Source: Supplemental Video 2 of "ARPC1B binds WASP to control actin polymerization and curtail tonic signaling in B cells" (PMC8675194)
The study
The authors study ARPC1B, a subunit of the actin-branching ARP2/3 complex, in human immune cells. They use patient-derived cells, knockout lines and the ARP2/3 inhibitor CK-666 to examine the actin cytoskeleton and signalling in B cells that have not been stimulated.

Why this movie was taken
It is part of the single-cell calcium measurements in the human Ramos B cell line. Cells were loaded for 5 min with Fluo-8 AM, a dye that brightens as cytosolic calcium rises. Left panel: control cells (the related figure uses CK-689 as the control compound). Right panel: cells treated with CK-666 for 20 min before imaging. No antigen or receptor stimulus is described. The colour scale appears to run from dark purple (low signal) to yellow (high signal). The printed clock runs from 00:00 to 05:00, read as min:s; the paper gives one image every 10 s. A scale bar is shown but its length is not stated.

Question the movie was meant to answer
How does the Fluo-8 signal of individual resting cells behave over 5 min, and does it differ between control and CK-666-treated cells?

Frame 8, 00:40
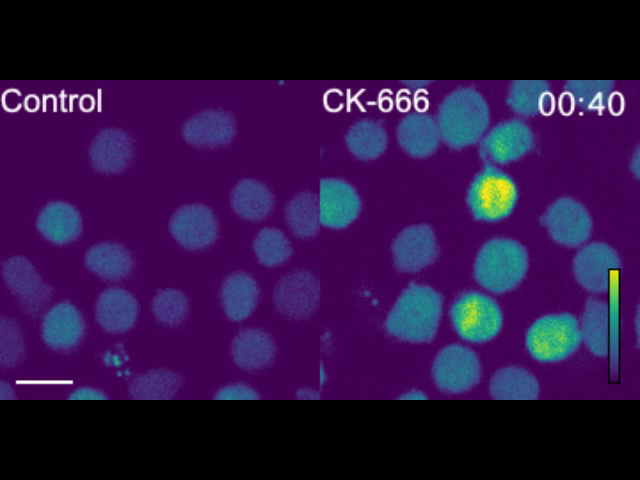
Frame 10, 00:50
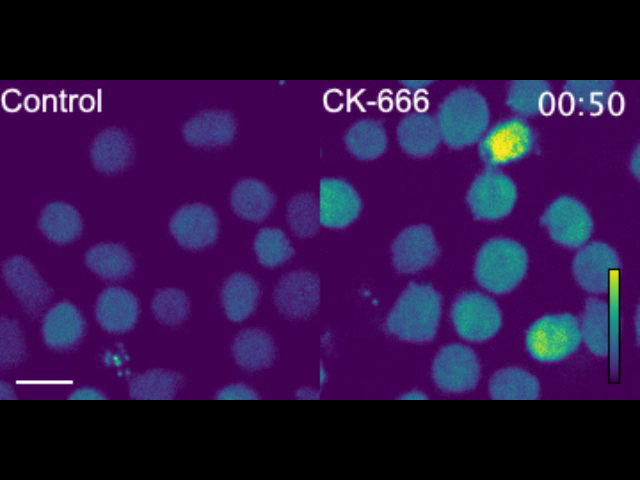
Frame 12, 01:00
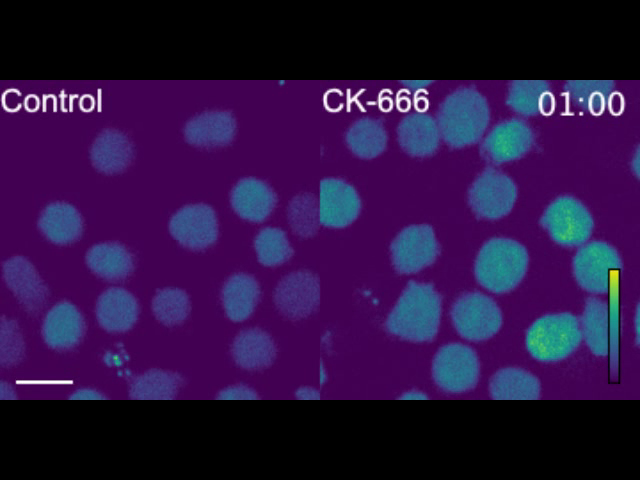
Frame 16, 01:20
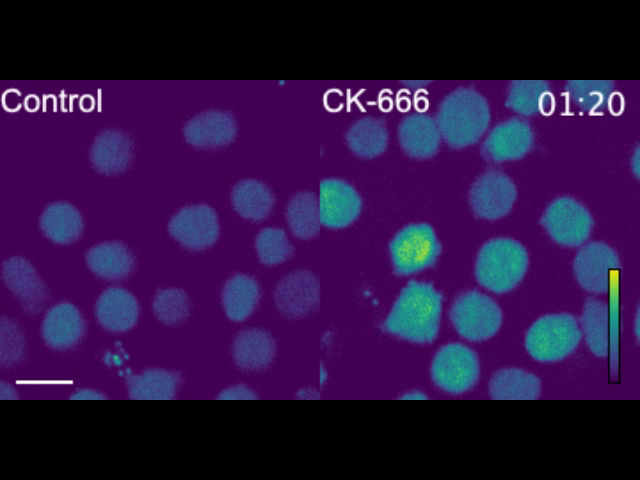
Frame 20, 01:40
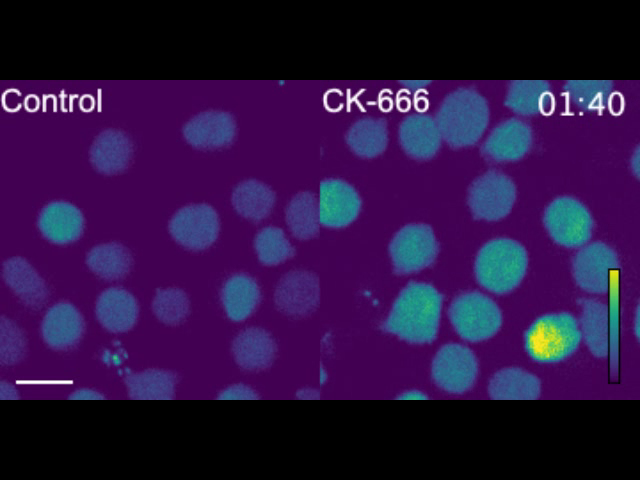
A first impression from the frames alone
The upper bridged cell reaches its largest peaks only within about 10 s of a surge in its partner. The lower cell makes three large surges, at 00:40, 02:30 and 04:20. The upper cell's three scale-saturating peaks come at 00:50, 02:40 and 04:20. Its solitary rises, at about 00:10, 02:00, 03:30 and 05:00, look smaller. The notes tested whether the two cells fire together and found chance sufficient. They did not ask whether the partner changes the size of a rise that would have occurred anyway. Inference: a weak input from the partner, through the process, contact or released ATP, could boost an independent oscillator without setting its timing. This would explain both the solitary firing and the joint surges. Three events are few, the pattern was found after viewing, and the order is not constant (lower first twice, same frame once).

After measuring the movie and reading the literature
A B cell's biggest calcium spikes match its neighbour's
In one pair of neighbouring drug-treated B cells, all three of the upper cell's biggest calcium spikes came within 10 seconds of a spike in the lower cell and none of its four smaller spikes did, but both cells had a slow rhythm of about 100-110 seconds, so a lucky alignment is not excluded and no effect of one cell on the other is shown.

Tests the causal claim needs and cannot get here: many linked pairs, faster unsaturated imaging, and blocking or cutting the link. The test that could be run, shifting one trace against the other, does not support it.

The description itself is accurate. In the CK-666 field, two neighbouring Ramos cells have a faint fuzzy link between them. The movie contains 31 distinct images at 10 s spacing. The lower cell surges at 00:40, 02:30 and 04:20. The upper cell rises seven times: 3 of 3 rises at or 10 s after a lower-cell surge reach 208, 189 and 232, and 4 of 4 others reach only 130-149. The gap survives changes of ROI, summed intensity, 3-frame area and peak threshold. Only paired peaks contain saturated pixels, so the true difference is, if anything, larger. Stray light is not the cause: empty discs at the same distance stay dark.

The appealing reading is that a surging partner enlarges a rise the cell would have made anyway. Intervals before paired and solitary rises overlap, which fits. But this is three events in one pair. The lower cell repeats every 110 s and the upper cell's large rises every 100-110 s, so three coincidences are close to one coincidence of phase. Shifting the lower trace recreates the perfect split at 5 of 31 offsets. Shifting all cells randomly gives it in this pair in 16% of runs and in some neighbouring pair in 19%; a distant real pair also shows it. Surrogates that do not keep the rhythm give 2.8%, so coupling that also created the shared rhythm remains possible.

Independent support is thin. Neighbours correlate slightly better than distant cells in the CK-666 field (p=0.05), but not significantly once this pair is removed, nor in knockout, wild-type or control fields. No testable neighbour pair repeats the pattern: 0 of 3 in the knockout movie, 0 of 5 in the control field.

The source paper analyses cells singly: overlaid traces and per-cell variance; the full supplement adds no calcium figure. The nearest paper I opened shows evoked calcium passing along nanotubes in retinal epithelial cells. A partner-dependent spike size in resting B cells would be a new case of that kind.

Verdict: the pattern is in the pixels, its cause is untested, and chance alignment is the better bet (about 75%). The novelty label applies only if the association is causal, which I put at 13% in the stated form.

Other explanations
1) Local influence (process, contact, ATP or another secreted factor) boosting the upper cell: about 18%. For: large effect; the upper cell follows by 10 s twice and shares a frame once; intervals before paired rises (40, 40, 50 s) overlap those before solitary rises (70, 50, 40 s), which fits amplitude change without resetting. Neighbour correlations exceed distant ones in the CK-666 field (difference 0.096, label-permutation p=0.05). Against: the phase-shift tests; that correlation gives p=0.11 without this pair, 0.12 in KO, 0.41 in WT, 0.38 in control. Reverse influence is not evident: the lower cell stayed flat around the solitary rise at 03:30 (62, 59, 60, 62), and changed little at 00:10 (79, 78, 70, 91); after 02:00 it ramped (63, 86, 100) to its 02:30 surge, which is ambiguous.
2) Common input (flow, medium, focus): about 4%. Against: the mean of the other 14 cells stays at 88-107 with no step at the three events; peaks differ by a frame twice.
3) Sampling artefact as sole cause: about 3%. At 10 s sampling, a transient of 10 s full width is caught at 54-100% of its height (simulation), so solitary peaks could be under-sampled; but this would not pick out the paired ones, and 3-frame area keeps the split.
4) Optical bleed: effectively excluded.
5) Calcium passing through the process: not testable. The strip between the cells brightens with both (R2 0.82), as protrusions or blur would; a check shows only a faint fuzzy link, and cytoplasmic continuity is not shown.

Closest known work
Nearest opened: PMC3310865 (passages). In ARPE-19 retinal pigment cells, a mechanically evoked calcium rise passes through a nanotube to the connected cell after a delay (20 s in its movie legend); unconnected neighbours do not respond. Same: delayed rise in a linked partner. Differs: evoked, epithelial, and a triggered rise rather than a larger rise in an oscillating cell. What would be left as new: partner-dependent peak height in resting, ARP2/3-inhibited B cells, seen here in one pair and not established as causal. It cites Watkins and Salter 2005 (immune cells linked by nanotubes), which I did not read.
PMC8675194 (opened): the source; same cells and oscillations, each cell treated alone.
PMC11011538 (abstract; opened by keyword): B-lymphoma cells exchange mitochondria through nanotubes; keyword search found no calcium result.
PMC10711657 (abstract; opened by keyword, no match): branched Arp2/3-dependent actin limits nanotube formation, so a link under CK-666 is plausible.
PMC5640625, PMC5553643 (abstracts only): calcium waves among astrocytes and among microglia through gap junctions and/or nucleotides.
My literature searches returned no report of partner-dependent calcium peak height in resting B cells.

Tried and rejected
Measurements against coupling: circular shifts 5/31 (9/31 at +/-20 s); same-frame matching fails, with 1 of 3 events in the same frame; random shifts 16% for the pair, 19% for any neighbour pair, 52% for any pair; a distant pair passes; 0 of 3 KO and 0 of 5 control neighbour pairs; general neighbour coupling not significant without this pair or in KO, WT and control fields, though the comparison detected strong injected coupling (40% of the nearest neighbour's trace, rank test p=6e-7), so weak or rare coupling could be missed. The simpler rank test gave p=0.048 in both CK-666 and KO fields, but its pairs are not independent and the permutation test weakened the KO result.
Artefacts rejected: bleed, ROI size and saturation, field-wide brightening. No visible relation between preceding interval and height in six intervals. Near and far halves of the upper cell peak in the same frame, so an intracellular wave cannot be resolved. Counting the 01:20 bump breaks the strict large/small alternation.

